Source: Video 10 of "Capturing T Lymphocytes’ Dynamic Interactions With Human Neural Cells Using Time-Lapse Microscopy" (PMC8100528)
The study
The authors place activated human CD8+ T cells on cultured primary human fetal astrocytes or neurons, film them live by spinning-disc confocal microscopy, and track how individual T cells move and interact with the neural cells.

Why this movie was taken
It is one of four example movies, one for each T cell behaviour class the authors defined by eye from cell shape and movement. The T cells were activated for 5 days with anti-CD3/anti-CD28 and labelled with CFSE; the astrocytes were labelled with Cell Tracker Orange-CMRA. The movie is a single 3D view of computer-reconstructed surfaces, not raw fluorescence: T cells are solid green, astrocytes are transparent magenta. Whether these astrocytes were untreated or pretreated with IL-1β is not stated. One image per minute for 10 min; the clock at bottom right is in minutes. Gridlines 10 µm.

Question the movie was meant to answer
What shape do these T cells have, how do they move, if at all, and how do they relate to the astrocyte surface over 10 min?

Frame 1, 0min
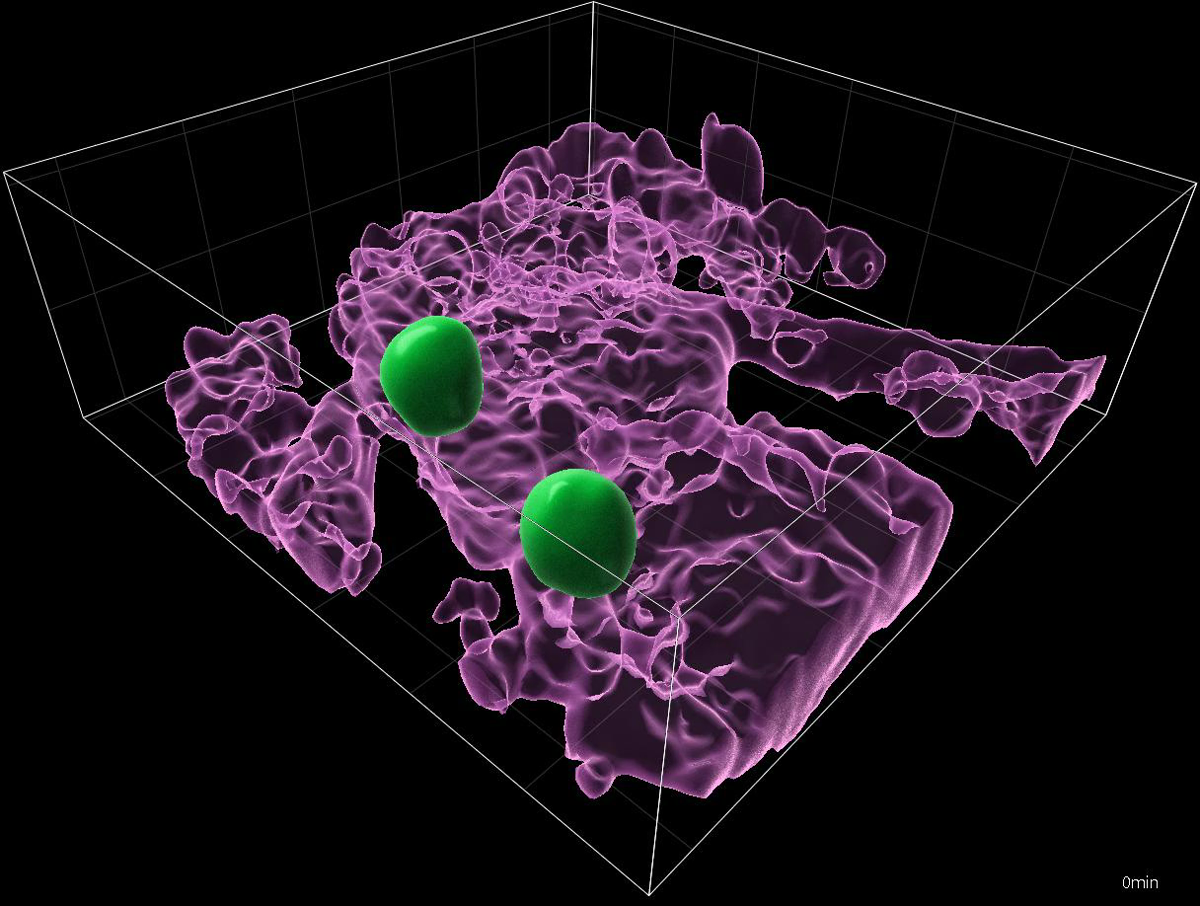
Two activated human CD8+ T cells share this field with a layer of primary fetal astrocytes. The astrocytes form broad, uneven bodies and extensions with gaps between them, and some are cut off at the edge of the imaged volume. In other settings, an activated T cell crawls by pushing actin-rich protrusions from a leading edge while myosin contracts its rear, the uropod, using integrins such as LFA-1 to grip ligands such as ICAM-1. Strong adhesion or antigen-receptor signalling can instead stop and flatten it against its partner. Shape is therefore a useful readout of whether a T cell is searching, attached or idle, and the next 10 minutes will test whether shape and movement agree.

At the start, both T cells are compact and nearly spherical, roughly 7–9 µm across by the grid, with no leading edge, uropod or spread footprint. The one over the upper astrocyte body is slightly more angular. This suggests that neither is polarized for crawling, though reconstruction could smooth away fine microvilli or thin lamellipodia. No transparent astrocyte surface veils either T cell, so both lie on the viewer's side of it, probably resting on or near its upper face rather than sunk into it. A single angle cannot prove contact, and one time point cannot show whether they are stationary.

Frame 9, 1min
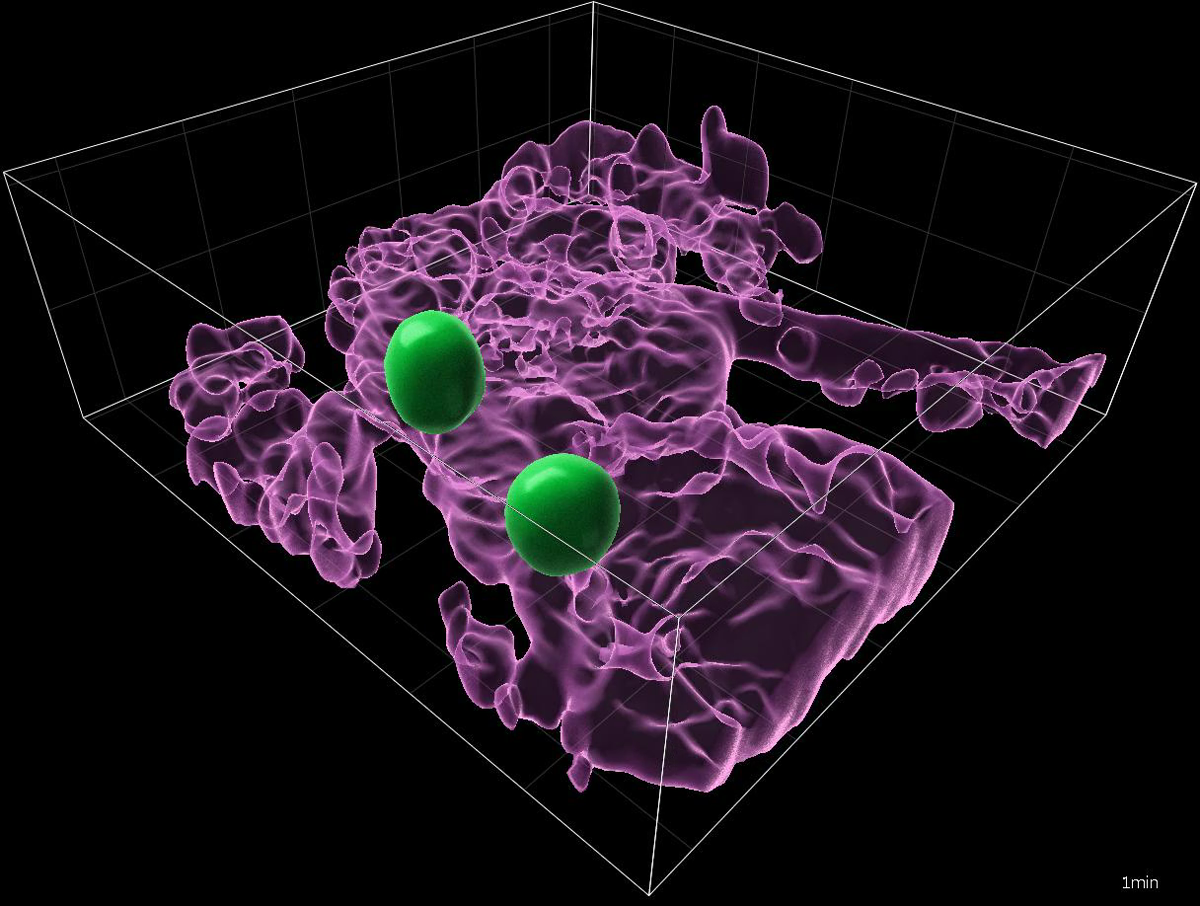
The lower T cell shifts without polarizing: it moves about 2 µm toward the upper T cell, yet stays round, with no leading edge or uropod. The upper T cell hardly changes position and loses its slight angularity, becoming a smooth ovoid. The main astrocyte bodies hold their places, so drift of the whole field does not explain the lower cell's step.

In other settings, activated T cells crawling on a good adhesive surface often cover 5–10 µm or more per minute with an elongated shape. A short step by a round cell is therefore more likely wobble or rolling on a loose attachment, perhaps nudged by fluid or the astrocyte beneath, than directed crawling. Part of it could be vertical, which this single view cannot separate. Neither cell flattens onto the astrocytes, so nothing yet suggests a spreading, synapse-like contact. The small astrocyte projections change outline, but fluctuating surface reconstruction could produce this as readily as membrane ruffling.

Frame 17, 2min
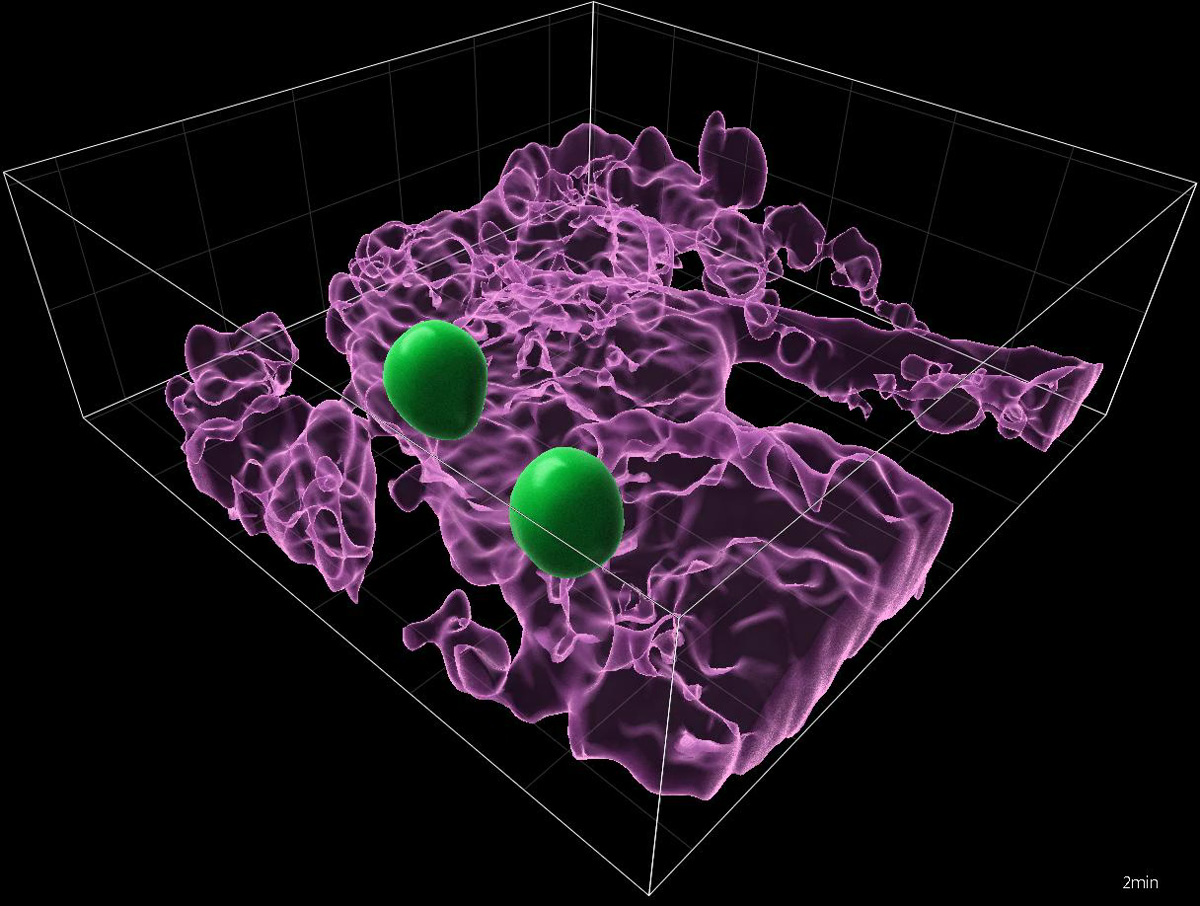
Both T cells are now essentially parked. The lower one stays within about 0.5 µm of where its earlier step left it, and the upper one shifts by less than 1 µm. Stopping after one short step counts against steady rolling or crawling and fits a cell jostling around a fixed spot. Something probably holds them there, perhaps weak adhesion to the astrocyte or simply gravity, which these frames cannot separate.

The upper cell regains a slight corner and the lower one becomes marginally taller, but neither extends a protrusion or uropod. These changes may be small cortical fluctuations or reconstruction noise, and they do not amount to polarization. Neither cell spreads against the astrocytes either.

The astrocyte margin just below the upper T cell puts out a rounded bud a few micrometres across, and a beaded row of astrocyte material, partly present at the start, reappears and lengthens behind the long, straight process. The bud could be a membrane ruffle or bleb. Growing the whole row in a minute is implausible; more likely, a thin, faintly labelled extension has crossed the surface-detection threshold.

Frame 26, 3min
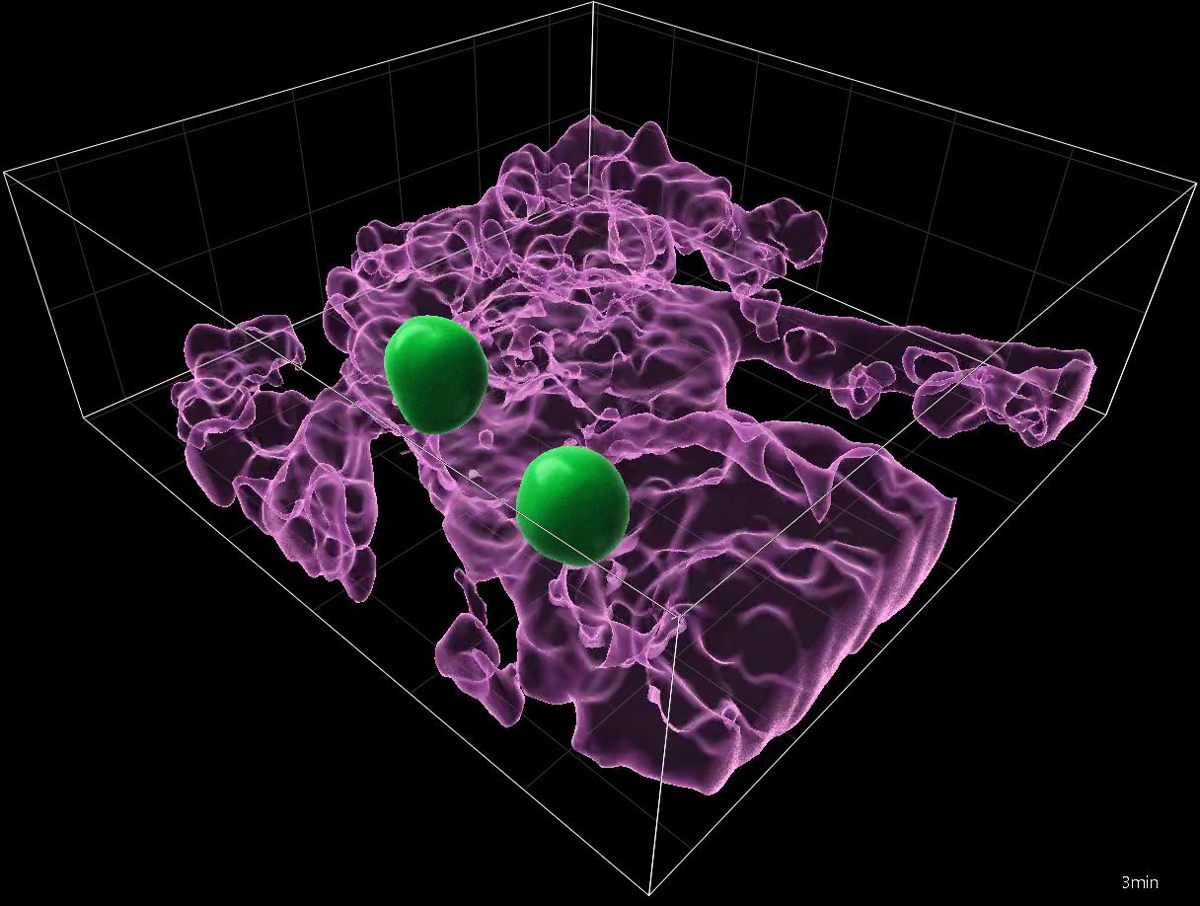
Both T cells remain parked, round and unpolarized. Each shifts by less than about 1 µm, and the main astrocyte edges move slightly in much the same direction, so some of this displacement is probably shared drift of the sample or imaging volume. Relative to the astrocytes, neither T cell makes a clear step of its own. That fits cells held loosely in place, although settled cells without firm adhesion could look the same.

The lower cell loses its slight extra height and becomes nearly spherical again, while the upper cell's outline tapers a little toward its lower end. The taper is too slight to be called a uropod, and no leading edge opposes it. Neither cell flattens against the astrocytes.

The rounded bud below the upper T cell, the beaded astrocyte row and a tall lobe at the back all vanish within this minute. For the row and the lobe, such rapid loss supports the earlier reading of faint material crossing the detection threshold, rather than astrocyte processes growing and retracting; the bud may have done the same or been drawn back in. The upper T cell above it shows no matching change.

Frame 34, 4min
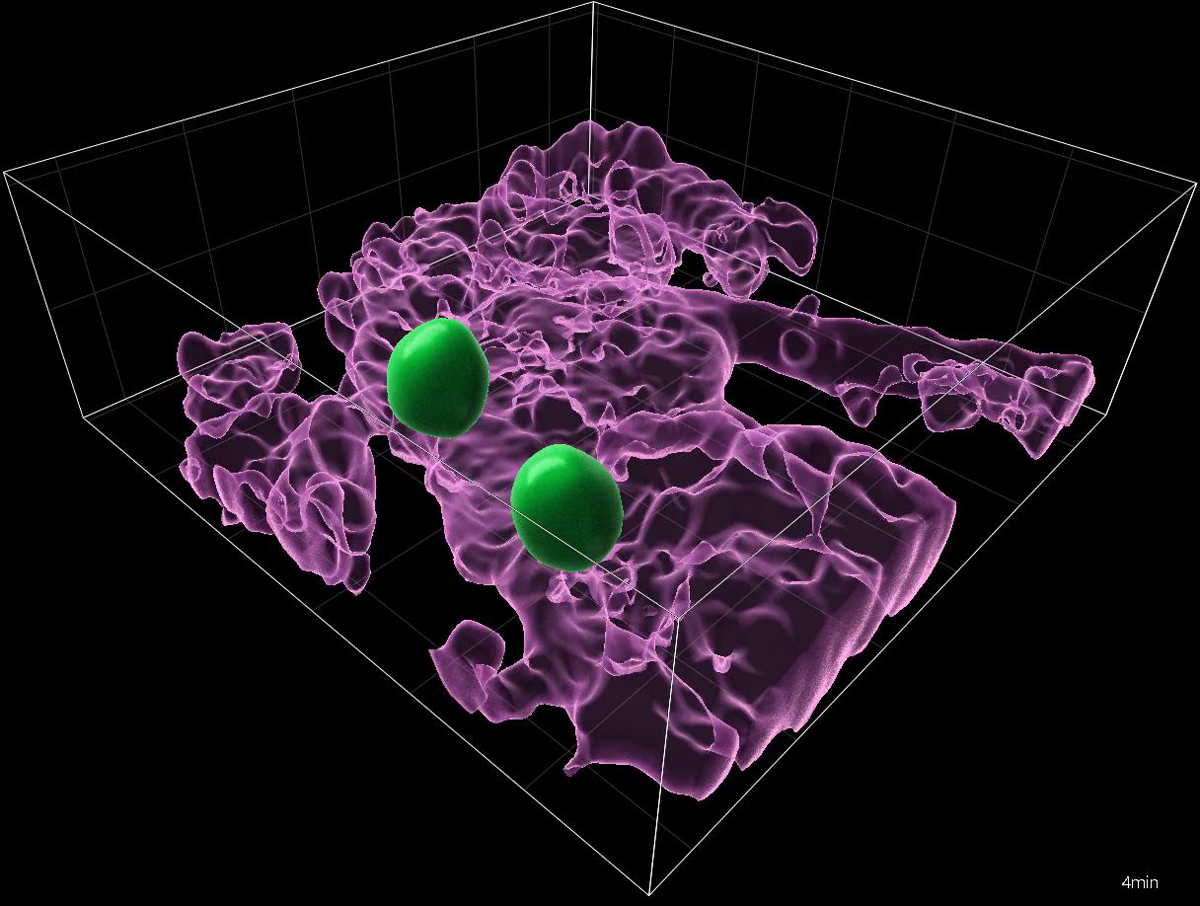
Both T cells stay parked and unpolarized, each moving only about 0.4 µm, well under a tenth of a cell diameter. Most astrocyte edges shift very slightly, by 0.1–0.3 µm, in one direction, and the upper T cell goes the same way, so part of its displacement is shared. The lower cell instead moves sideways, so its displacement may be its own, but it is too small to separate from wobble or surface-fitting error.

The upper cell loses the taper at its lower end and returns to a blunt ovoid, so that taper was not an emerging uropod, which would be expected to persist opposite a leading edge. The lower cell again becomes slightly taller than wide, as it did at 2 min. With each change reversing and no cell advance, mild cortical fluctuation or reconstruction noise remains more likely than polarization. Neither cell spreads on the astrocytes.

The small astrocyte lobe near the lower T cell now joins the main body by a broad bridge, while a thin sliver beside it disappears. Probably it was a dimly labelled extension all along, rather than new growth.

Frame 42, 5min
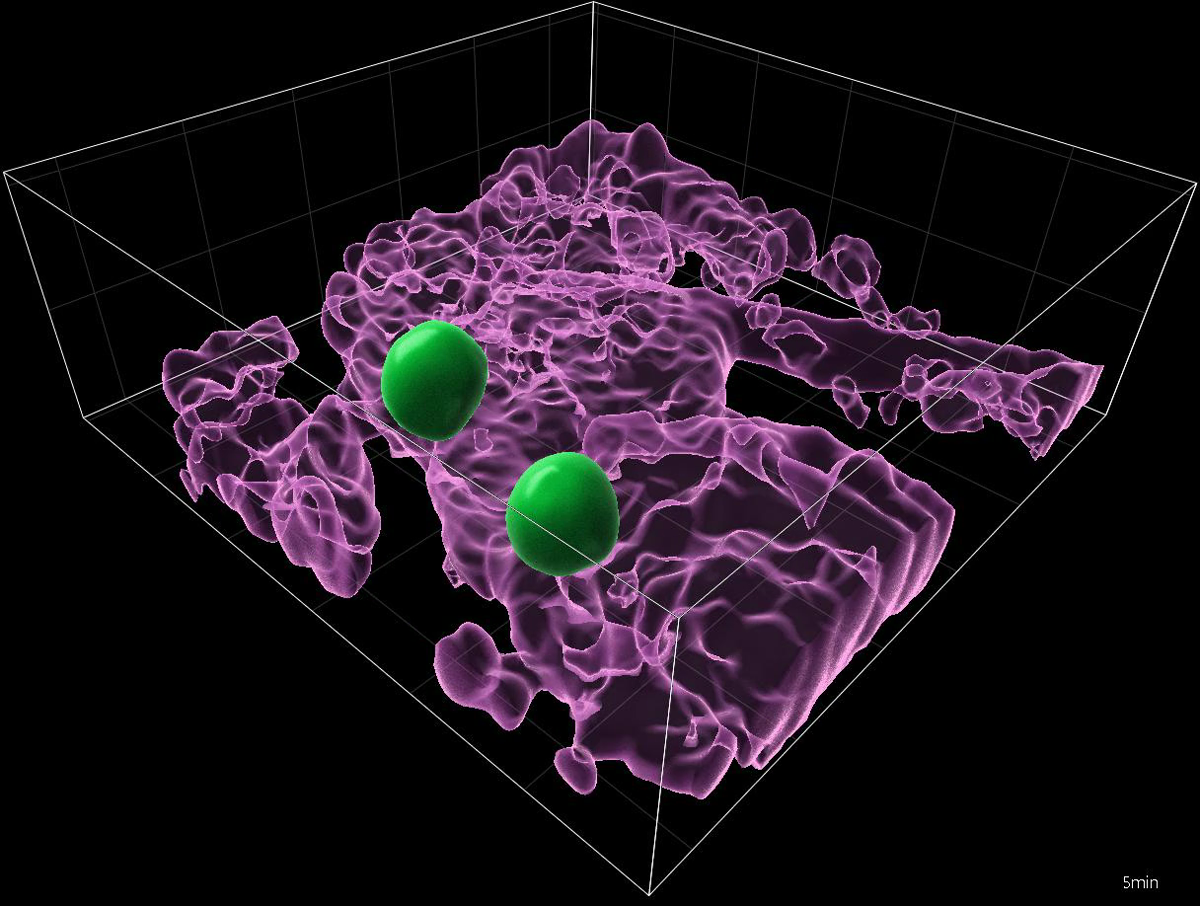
Both T cells stay round and parked at the halfway point, with no sign of switching to crawling. Each shifts well under 1 µm, and some nearby astrocyte edges shift slightly the same way, so drift may contribute. The lower cell has wandered by no more than about 1 µm since its first-minute step and is now back almost exactly where that step left it. The lower cell again loses its slight extra height and the upper one regains a faint corner. Such back-and-forth changes do not build into a leading edge, uropod or flattened contact.

This persistence, and especially the return to the same spot, fits unpolarized cells that are loosely tethered or simply resting; it cannot tell quiescence from adhesion.

The beaded astrocyte row returns behind the long process, close to where it appeared at 2 min, which strengthens the reading of a dim extension crossing the detection threshold. A small tip on the astrocyte body below the lower T cell swells into a bulb with a pinched base that may be detached, and the nearby bridge has narrowed, probably for the same reason rather than through fragmentation or T cell attack.

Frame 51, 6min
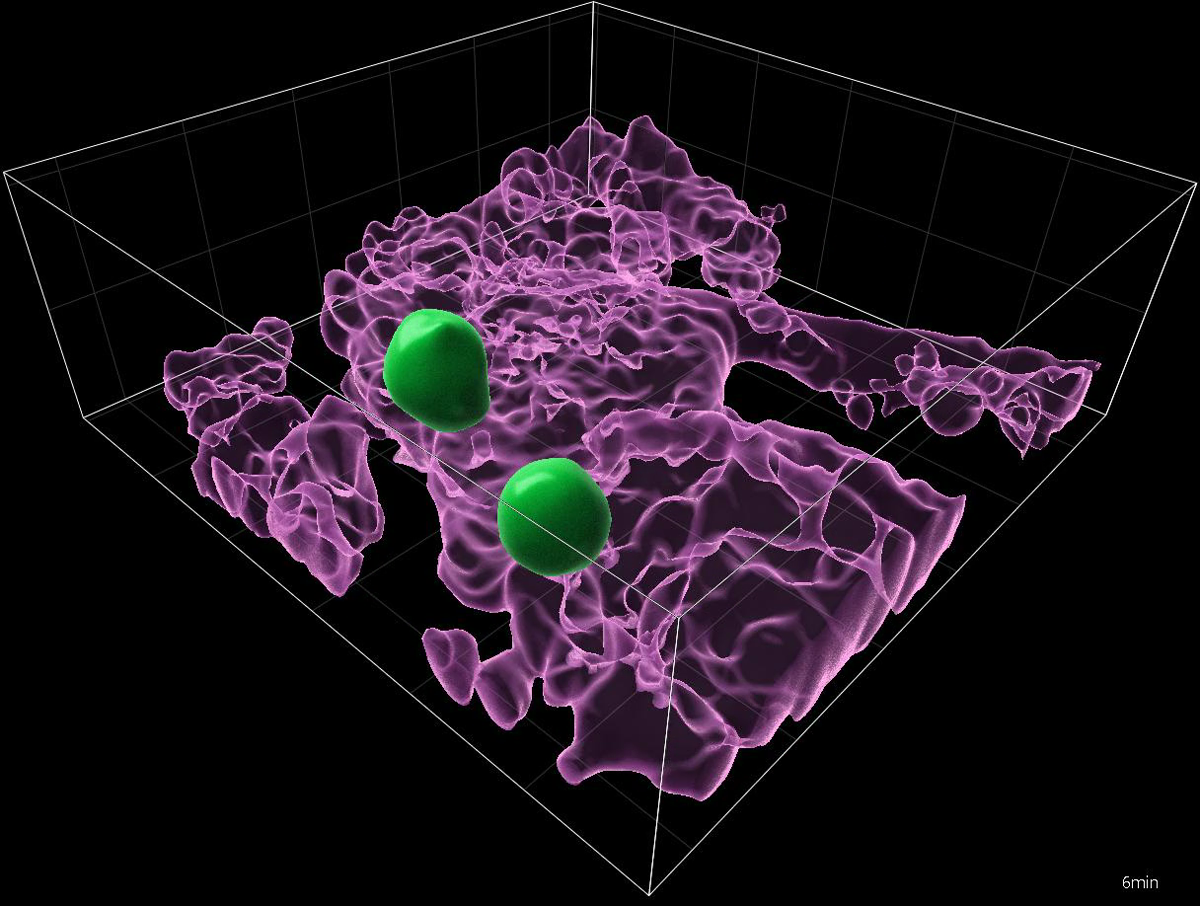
The upper T cell now deforms more noticeably, but still without polarizing into a crawler. Its top rises to a blunt ridge and one side flattens above a rounded lower bulge, while its centre moves only about 1 µm. The lower T cell again loses its slight extra height and shifts by about 0.6 µm in a different direction. Most main astrocyte edges show no matching shift, so shared drift alone cannot explain both movements.

An active actomyosin cortex could reshape the upper cell in place, although surface fitting could exaggerate its corners. If the ridge were an early leading edge, it should persist and the cell should advance. Neither cell visibly spreads on the astrocytes, but a round cell can still be held by a small contact hidden beneath it, so attachment and simple resting both remain possible.

The tip below the lower T cell now joins the main astrocyte body broadly, arguing against true fragmentation at 5 min. The nearby lobe splits and most of the beaded row disappears, again probably at the detection threshold.

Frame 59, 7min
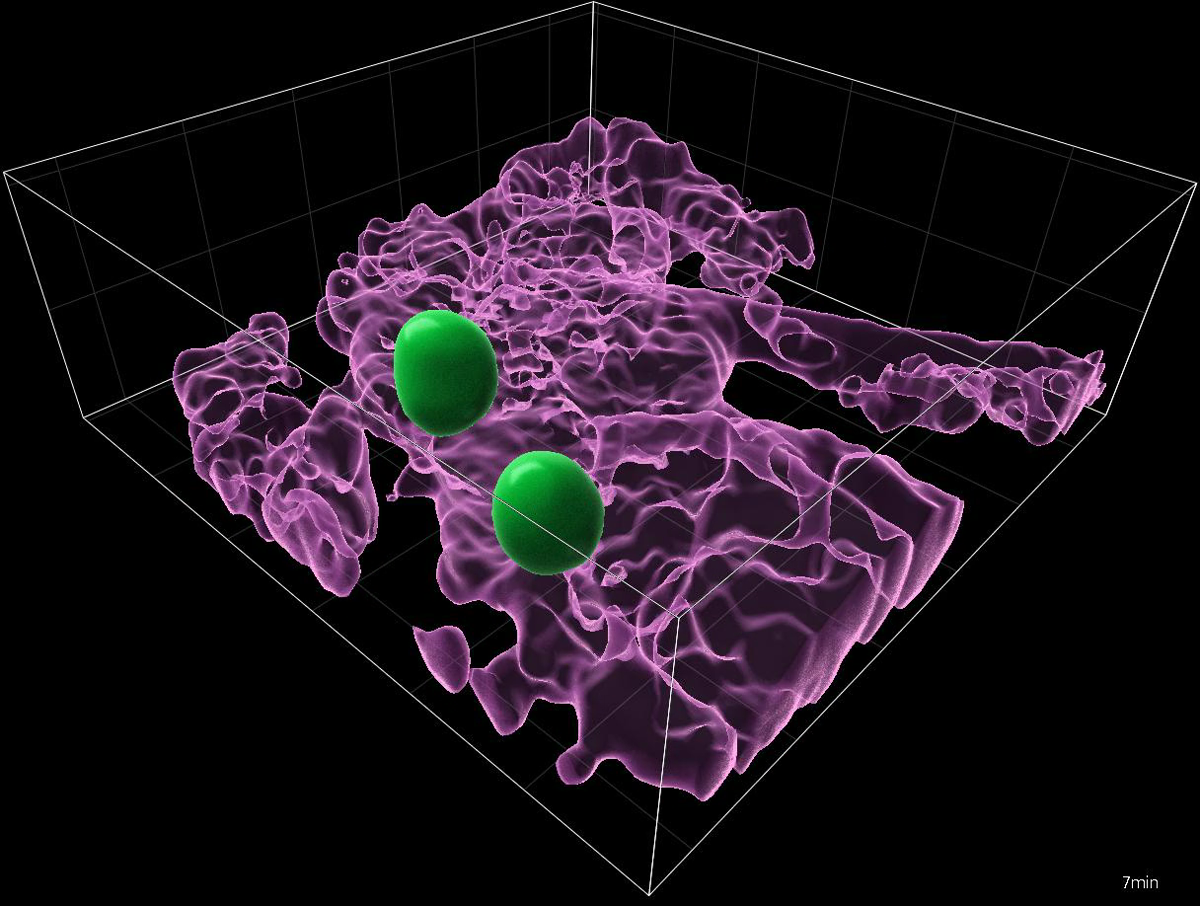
The upper T cell's reshaping does not develop into crawling: its blunt ridge and flattened side disappear within a minute, leaving a broad, smooth ovoid, and its centre moves only about 0.5 µm. That fails the test set at 6 min, so the ridge was not a lasting leading edge. A brief cortical contraction that relaxed could explain it, as could a surface-fitting error in a single time point.

The lower T cell shifts about 0.5 µm in roughly the opposite direction, toward the upper cell, and becomes slightly taller again, still without a protrusion or uropod. Opposite shifts argue against shared drift alone, but such small ones fit independent wobble about a resting place. Neither cell flattens onto the astrocytes.

The astrocyte margin just below the upper T cell again puts out a lobe, where the bud of 2 min came and went. Its return to the same place suggests a real but dim or ruffling part of the margin. Separate fragments along the near side of the long process merge into a nearly continuous band, probably a dim extension hovering around the detection threshold. The small lobe below the T cells stays separate.

